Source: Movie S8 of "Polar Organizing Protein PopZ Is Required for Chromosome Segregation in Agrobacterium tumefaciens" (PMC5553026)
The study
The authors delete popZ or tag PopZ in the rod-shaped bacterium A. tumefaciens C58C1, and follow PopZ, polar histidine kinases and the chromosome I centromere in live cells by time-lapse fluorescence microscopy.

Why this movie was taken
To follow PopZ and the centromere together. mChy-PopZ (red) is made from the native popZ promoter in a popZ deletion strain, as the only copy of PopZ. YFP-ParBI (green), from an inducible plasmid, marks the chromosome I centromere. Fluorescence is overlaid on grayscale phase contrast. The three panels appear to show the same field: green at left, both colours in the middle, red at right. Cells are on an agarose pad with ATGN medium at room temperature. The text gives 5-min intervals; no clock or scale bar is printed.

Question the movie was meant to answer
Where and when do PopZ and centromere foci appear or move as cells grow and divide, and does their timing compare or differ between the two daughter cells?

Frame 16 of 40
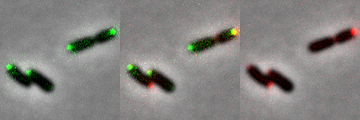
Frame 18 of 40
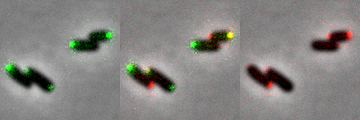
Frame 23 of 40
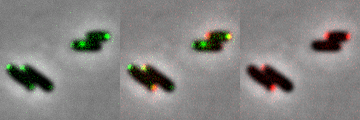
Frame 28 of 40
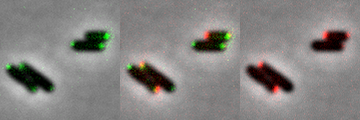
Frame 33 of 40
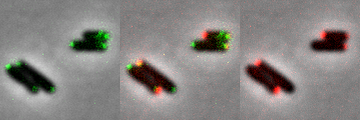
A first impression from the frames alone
Centromere segregation starts only when the outer pole has little or no PopZ. Seen: in the lower late daughter, mChy-PopZ at the former growth pole fades to background by about frames 17-18, and its ParBI focus splits at about frame 19. In the upper late daughter, PopZ stays at that pole much longer. It fades at about frames 32-35, as the ParBI focus spreads and splits at frames 32-33. Both early daughters have outer poles with no visible PopZ throughout, and they split at frames 12 and 23. Inference: one rule fits both the old-pole-first order and the longer delay in the upper pair. A growth pole may have to shed PopZ, or mature into an old pole, before its centromere duplicates or is released. New-pole PopZ amount predicts the opposite order. Clearance is not sufficient, because the upper early daughter still waits about five frames after separation. The reverse is possible (centromere release dissolves the cluster), as is a shared cell-cycle signal. There are only two late daughters, and in the upper one the two events overlap within frame resolution.

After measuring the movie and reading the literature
Centromere can split before PopZ fully leaves
In one of two late-dividing Agrobacterium daughters the tether protein PopZ had almost gone from the outer pole when the centromere split, but in the other a clear PopZ spot was still there, so the proposed rule "PopZ must leave first" fails in one of the only two cells that can test it.

The tests that would settle this claim, many sibling pairs with both markers and PopZ held at the outer pole, cannot be run on these files, and the one test that can be run goes against it in 1 of 2 cells.

When an Agrobacterium cell divides, one daughter inherits the growth pole with its PopZ cluster and the other an old pole without it. The first reader proposed that a centromere splits only after the outer pole has lost PopZ. Only the two PopZ-inheriting daughters can test this.

In the lower one it nearly holds. PopZ falls gradually from before division to 31±6 at frame 18 and 18±4 at frame 19, when the second centromere focus appears. In the upper one it fails. PopZ stays at 112-132 over frames 28-32, the centromere shows a shoulder at frames 31-32 and a distinct second focus at frame 33, and PopZ is then 89-90. The same fit on a pole without PopZ gives 9-25, and the middle panel agrees. PopZ reaches 23 only at frame 36, as the centromere nears the far pole. Bleaching and the neighbour's focus do not explain this. The percentage is rough: pre-division values are clipped, scatter between frames is about 28 units, and the two poles fluctuate in opposite directions, as focus tilt or exchange could give.

So loss and split fall near each other, but the level of PopZ at the split differs. That nearness is evidence for some link, and I cannot exclude a soft threshold. The simpler account, untested, is a shared maturation programme with timing that varies with cell type and size. The shortest of the four daughters waits about 15 frames and the longest does not wait, though the two middle cells do not rank reliably and the paper's length correlation is weak in PopZ+ cells (R2 0.148).

The paper already says PopZ completes relocation well before segregation in these daughters, repeats it in this movie's legend, and draws this very cell without outer PopZ at the split. Its timing plot scores arrival at the new pole instead, and its model draws residual PopZ as the centromere leaves. What is left as new is small: in one cell, the outer focus outlasts the split. PopZ clearance itself repeats in three other movies, none with a centromere marker. In Caulobacter, release from PopZ is an identified step, so the general idea is not new either.

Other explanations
1) Strict gate (split only after outer PopZ is gone). For: lower cell (1 of 2). Against: upper cell, PopZ 89-90 at f33 and 123-132 when the ParB shoulder appears, with control pole 9-25. About 5%.
2) Soft threshold (PopZ must fall below some fraction). For: neither of 2 cells splits at full PopZ, and PopZ dips to its lowest so far in the upper cell in the split frame, f33. Against: the upper cell already reads 115 at f24 and 112-120 at f28-30 with no lasting second focus; pre-division values are clipped. About 15%.
3) Reverse (centromere departure speeds PopZ loss). For: upper cell drops from 123 to 23 over f32-36 as the centromere travels. Against: lower cell had lost most PopZ before its split. About 10%.
4) Display, bleaching or neighbour bleed. Against: new-pole PopZ in the same cell stays at 167-203 over f28-37; outer and sibling foci are fitted separately, about 10 px apart; two panels agree. Focus tilt may explain the frame scatter but not the persistent focus or its final loss. About 5%.

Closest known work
Nearest: PMC5553026 (source, opened): same cells. States that relocation precedes segregation and that length correlates with timing. Left as new: only the measurement that in 1 of 2 PopZ+ cells here the outer focus outlasts the split, against the legend and the Fig 5A cartoon but allowed by the Fig 6 drawing.
PMC9239152 (opened, passages): A. tumefaciens PodJ holds origins at the old pole, PopZ at the new pole. Background for an anchor hand-over; no live timing of split against PopZ loss in the passages read.
PMC10120649 (opened, passages; preprint): in Caulobacter, parS release from the PopZ anchor is a distinct step, blocked by a ParA variant. Same idea of release from PopZ as a control point; different organism, and loss of the PopZ focus is not the proposed trigger.
PMC5686542 (opened, passages): A. tumefaciens PopZ at the growth pole; PodJ proposed to drive growth-to-old-pole transition. No centromere timing in the passages read.
PMC10127582 (abstract only): PodJ-PopZ interaction in Caulobacter.

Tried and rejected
Strict PopZ-absence rule: fails in 1 of 2 informative cells. Bleaching: rejected, new-pole focus of the same cell stays bright. Sibling bleed: two-focus fit keeps them apart. Panel display effect: red and middle panels agree. Repeated frames: none. The single-disc measurement was replaced by fits because of neighbours. Normalising to the new pole exposed opposite fluctuations of the two foci and larger scatter than the fit errors, so the "40%" is approximate. The popZ deletion movie shows centromeres duplicating without PopZ but cannot test a block imposed by PopZ. Six literature searches gave no open paper plotting outer-pole PopZ against split time.

